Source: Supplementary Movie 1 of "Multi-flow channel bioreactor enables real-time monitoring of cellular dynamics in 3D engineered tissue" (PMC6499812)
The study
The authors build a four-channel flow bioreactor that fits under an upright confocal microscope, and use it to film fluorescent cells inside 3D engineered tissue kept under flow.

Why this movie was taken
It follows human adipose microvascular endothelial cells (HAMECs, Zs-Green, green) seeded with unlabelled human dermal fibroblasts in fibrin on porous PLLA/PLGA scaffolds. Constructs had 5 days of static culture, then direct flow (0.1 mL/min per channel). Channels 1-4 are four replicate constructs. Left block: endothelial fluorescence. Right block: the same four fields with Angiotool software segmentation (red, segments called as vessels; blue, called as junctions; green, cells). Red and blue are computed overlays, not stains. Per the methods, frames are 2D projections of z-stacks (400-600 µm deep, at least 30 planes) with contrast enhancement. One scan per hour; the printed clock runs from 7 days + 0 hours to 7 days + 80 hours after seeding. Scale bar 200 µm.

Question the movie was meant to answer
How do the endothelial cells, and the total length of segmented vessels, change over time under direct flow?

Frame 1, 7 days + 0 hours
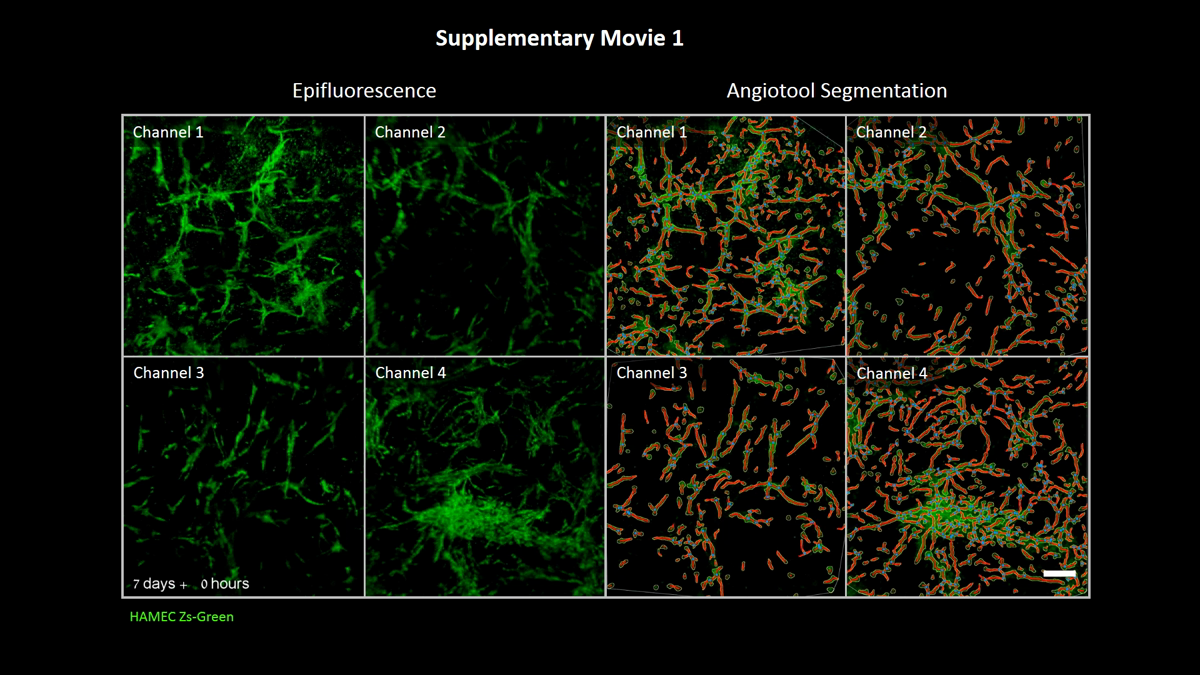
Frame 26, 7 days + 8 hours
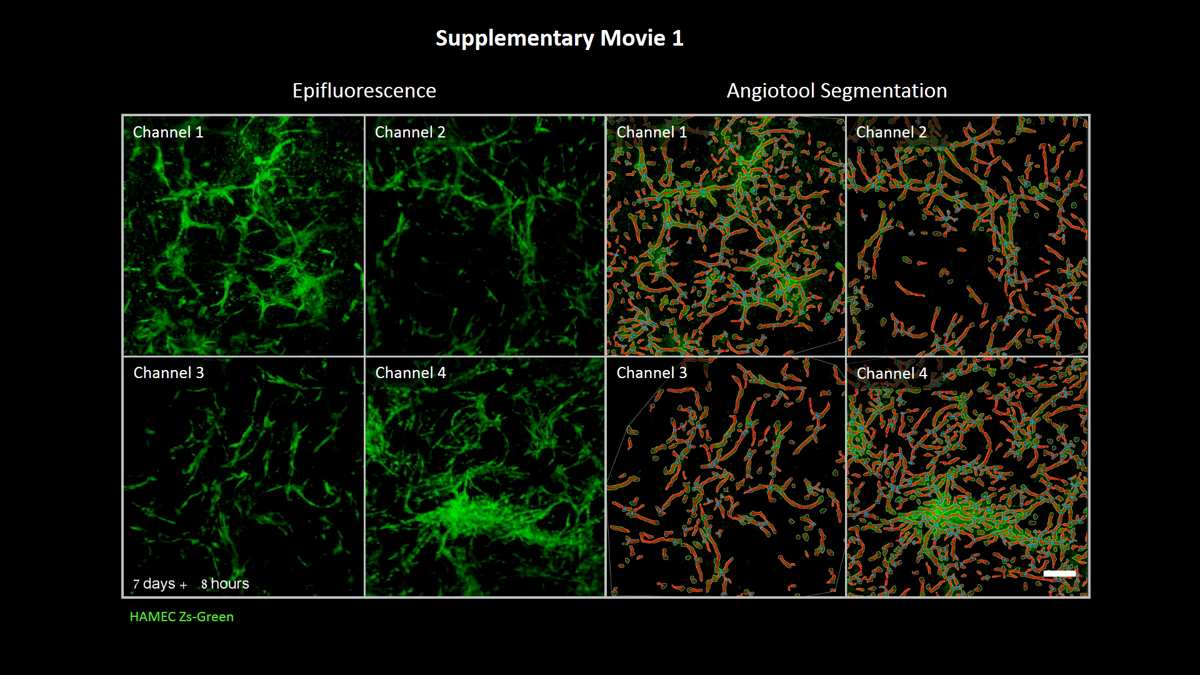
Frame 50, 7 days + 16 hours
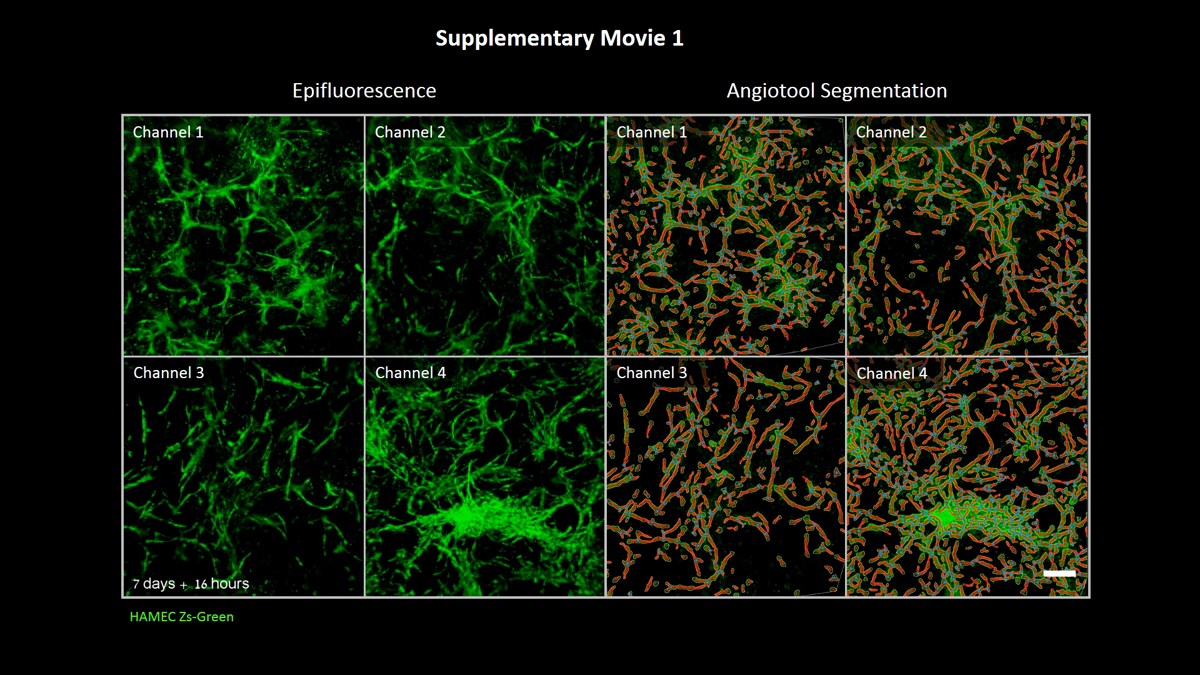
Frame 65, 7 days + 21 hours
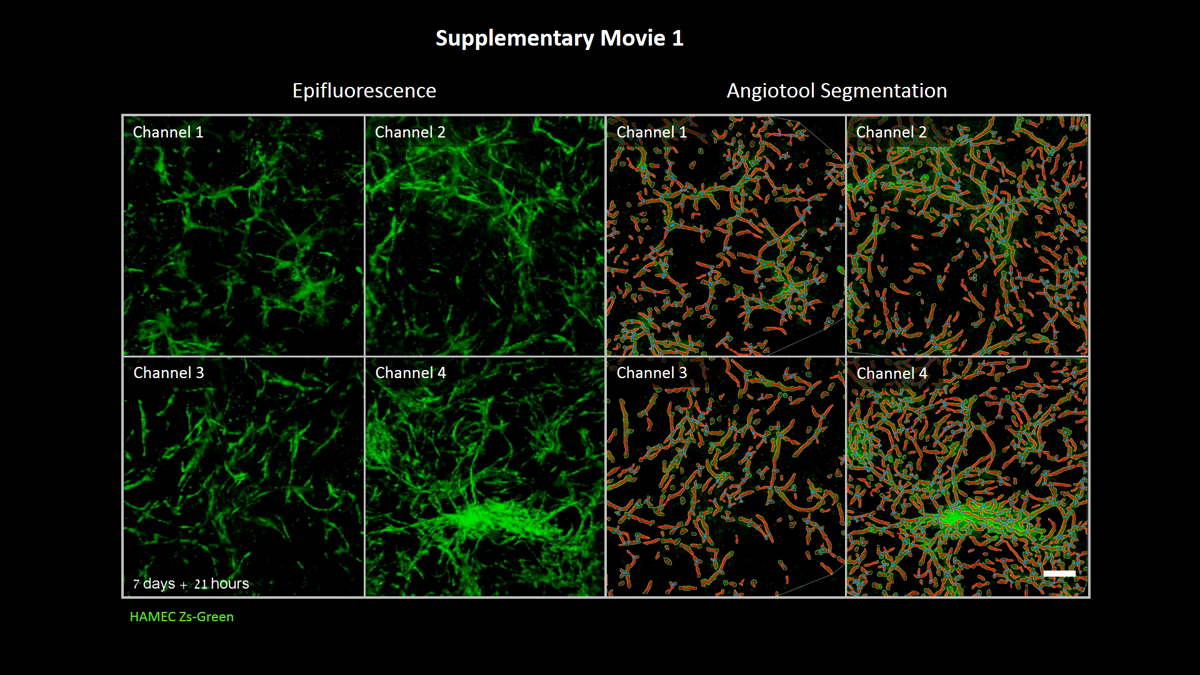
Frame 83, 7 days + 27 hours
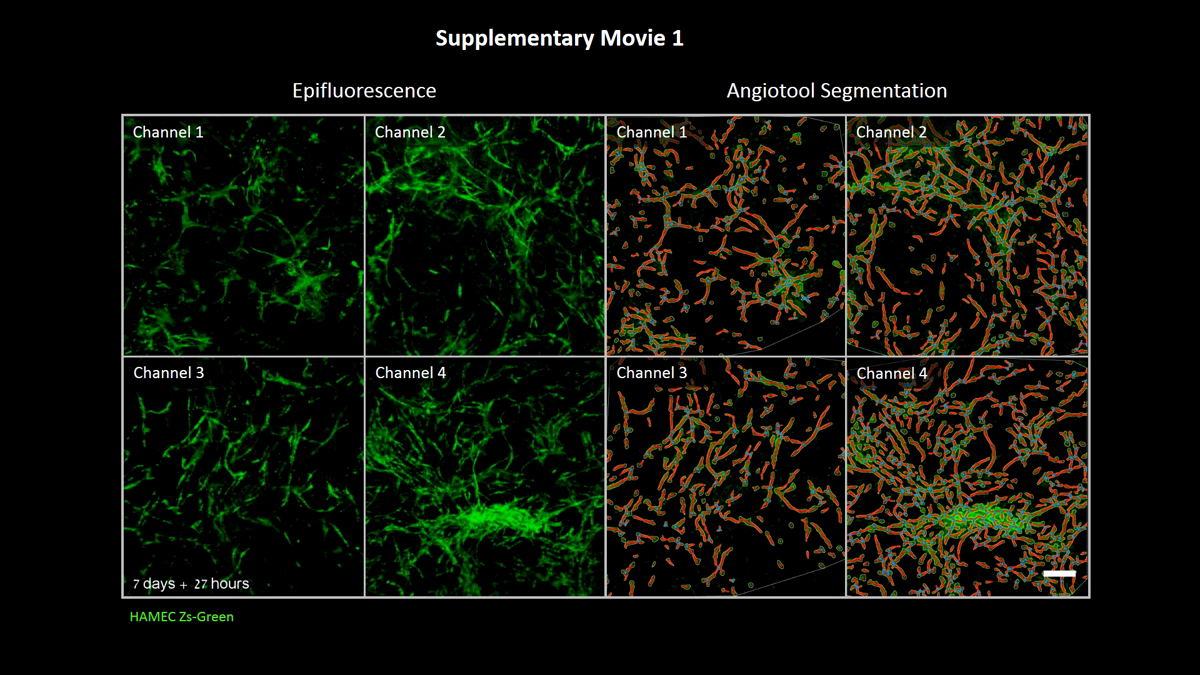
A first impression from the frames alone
Constructs convert from joined cords to arrays of separate spindles. Seen: channel 1 begins with thick branching cords and ends with many short spindles. Channel 2's right-hand cord and upper arc become parallel separate cells. Channel 4's early mesh becomes regular dash-like, aligned cells by about 57 h. Segmented length does not register this in channel 1. Known: loss of junctions, endothelial-to-mesenchymal change or lack of mural support can disperse endothelial cords. Inference: a shared dispersal programme may be running in several constructs. The notes say one bypass-flow construct also ends as aligned spindles, so direct flow may not be needed.

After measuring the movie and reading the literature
Vessel cords give way to short separate pieces
In lab-grown tissue filmed for about four days, bright strands of vessel-lining cells give way to more and shorter bright pieces in all four tissues with flow through them and two of three with flow only past them, but a mid-movie imaging break and sharpening images leave it untested whether cells truly lose their joins.

The claim that needs testing most, that cells lose their joins, could not be tested: there is no junction stain or raw z-stack, and I made no single-cell tracks.

What is seen is a change of pattern. With the brightest tenth of each field as foreground, separate pieces rise in 4 of 4 direct-flow constructs (73 to 132, 81 to 153, 84 to 123, 99 to 154), and length held in short pieces rises in all four. Channel 1's lattice is recognisable for about 40 hours, then mostly lost. Channel 4's largest mass falls from 30% to 12%. Other parts of the observation fail: alignment does not generally increase, and branch points rise in channel 3. Segmented length is flat only in channel 1.

Movie 1 has a hidden join. At printed 30 to 31 h, channels 2-4 lose more than half their brightness. Registration to Movie 2, which shows the same constructs, indicates about nine scans missing there, so the later clock is about 9 h early. Methods say the z-stack was redefined after medium replacement; a changed depth is a likely cause, by inference. The bypass bioreactor has its own drop at 73-74 h.

The join does not make the trend: counts rise before and after it in 4 of 4, and it adds none. Counts also rise after strong equalising blur. But blurred piece size falls at every threshold only in channel 2 of the four; channel 3 is flat, channels 1 and 4 mixed. Images also sharpen with time, least in bypass channel 7, which does not fragment. Added scattered cells could raise counts without any cord breaking.

Bypass channels 5 and 6 fragment (85 to 126, 117 to 154); channel 7 does not (100 to 97). After the bypass step all three bypass counts drift down. Direct flow is therefore not required, and the change is not universal. The best account is slow redistribution of cells away from cords, exaggerated by imaging, at about even odds. Mesenchymal change or a shared programme is untested.

The paper plots total length and angles, attributes the plateau to anastomosis and calls the networks stable. The nearest opened paper, PMC4673462, reports stabilising networks in related static constructs; what is left as new is undrugged fragmentation, if real. The firm by-products are the missing scans and the warning that total length does not measure connection. Deciding test: connectivity in raw stacks at fixed depth, with endpoint VE-cadherin staining.

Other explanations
1. Mainly imaging: re-set z-range, dimmer deep cords, contrast equalisation and sharpening show already separate cells as dashes. 30%. For: brightness steps shared within each bioreactor (ch2-4; ch5-7), sharpness tracks fragmentation, ch5 more beaded across one scan. Against: steady slopes in 4 of 4 before and after the join, none added at the join, counts survive blur.

2. Programmed dispersal by junction loss or mesenchymal change, common to the constructs. 7%. For: ch5 and ch6 also fragment. Against: ch7 does not; ch3 gains branch points and keeps blurred piece size; no marker.

3. Normal cluster thinning and sprouting, leaving joining strands too thin or dim to detect. 8%. For: cluster thinning is described in this construct type (PMC4673462); late beaded strands in ch5 follow old lines. Against: most of ch1's old lines are no longer traced late on.

4. Direct flow as sole cause. 5%. Against: 2 of 3 bypass constructs change too.

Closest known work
Nearest opened: PMC4673462 (passages), same group, similar constructs, static: clusters sprout into a branched network near day 7 and stabilise by day 14; cluster thinning forms junctions; VEGFR2 inhibition causes regression. Same: construct type, imaging, contrast processing. Differs: reported end is a stable interconnected network and regression was drug-induced. Left as new: more and shorter pieces over days 7-11 without a drug, in 6 of 7 constructs, if it is not imaging.

PMC6209673 (opened): endothelial/stromal networks in fibrin, called stable for 3 weeks although mean tubule length falls while junctions and tubules increase in at least one comparison. Same: shorter segments with time. Differs: mesenchymal stromal support, static, junctions increase.

PMC9767233 (not opened; search abstract): live imaging of endothelial-to-mesenchymal change in a liver chip; different cells.

Five searches gave no report of this breakup in these constructs. Regression of poorly supported cords in culture is established knowledge.

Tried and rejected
- Abrupt breakup at 31 h: rejected as biology; it is a join with about nine scans missing and a brightness drop in ch2-4.
- The join as cause of the whole trend: rejected, no added pieces in 4 of 4.
- Blur alone as full explanation of the counts: rejected in 4 of 4; for piece size it is not rejected in ch3 and only partly in ch1 and ch4.
- General alignment into arrays and general branch-point loss: rejected.
- Direct-flow specificity: rejected, ch5 and ch6 also fragment.
- General flat segmented length: rejected, holds in ch1 only.
- First, unregistered frame matching failed (near 0.2); redone after registration.
- Overlay piece length: discarded, my extraction breaks lines.

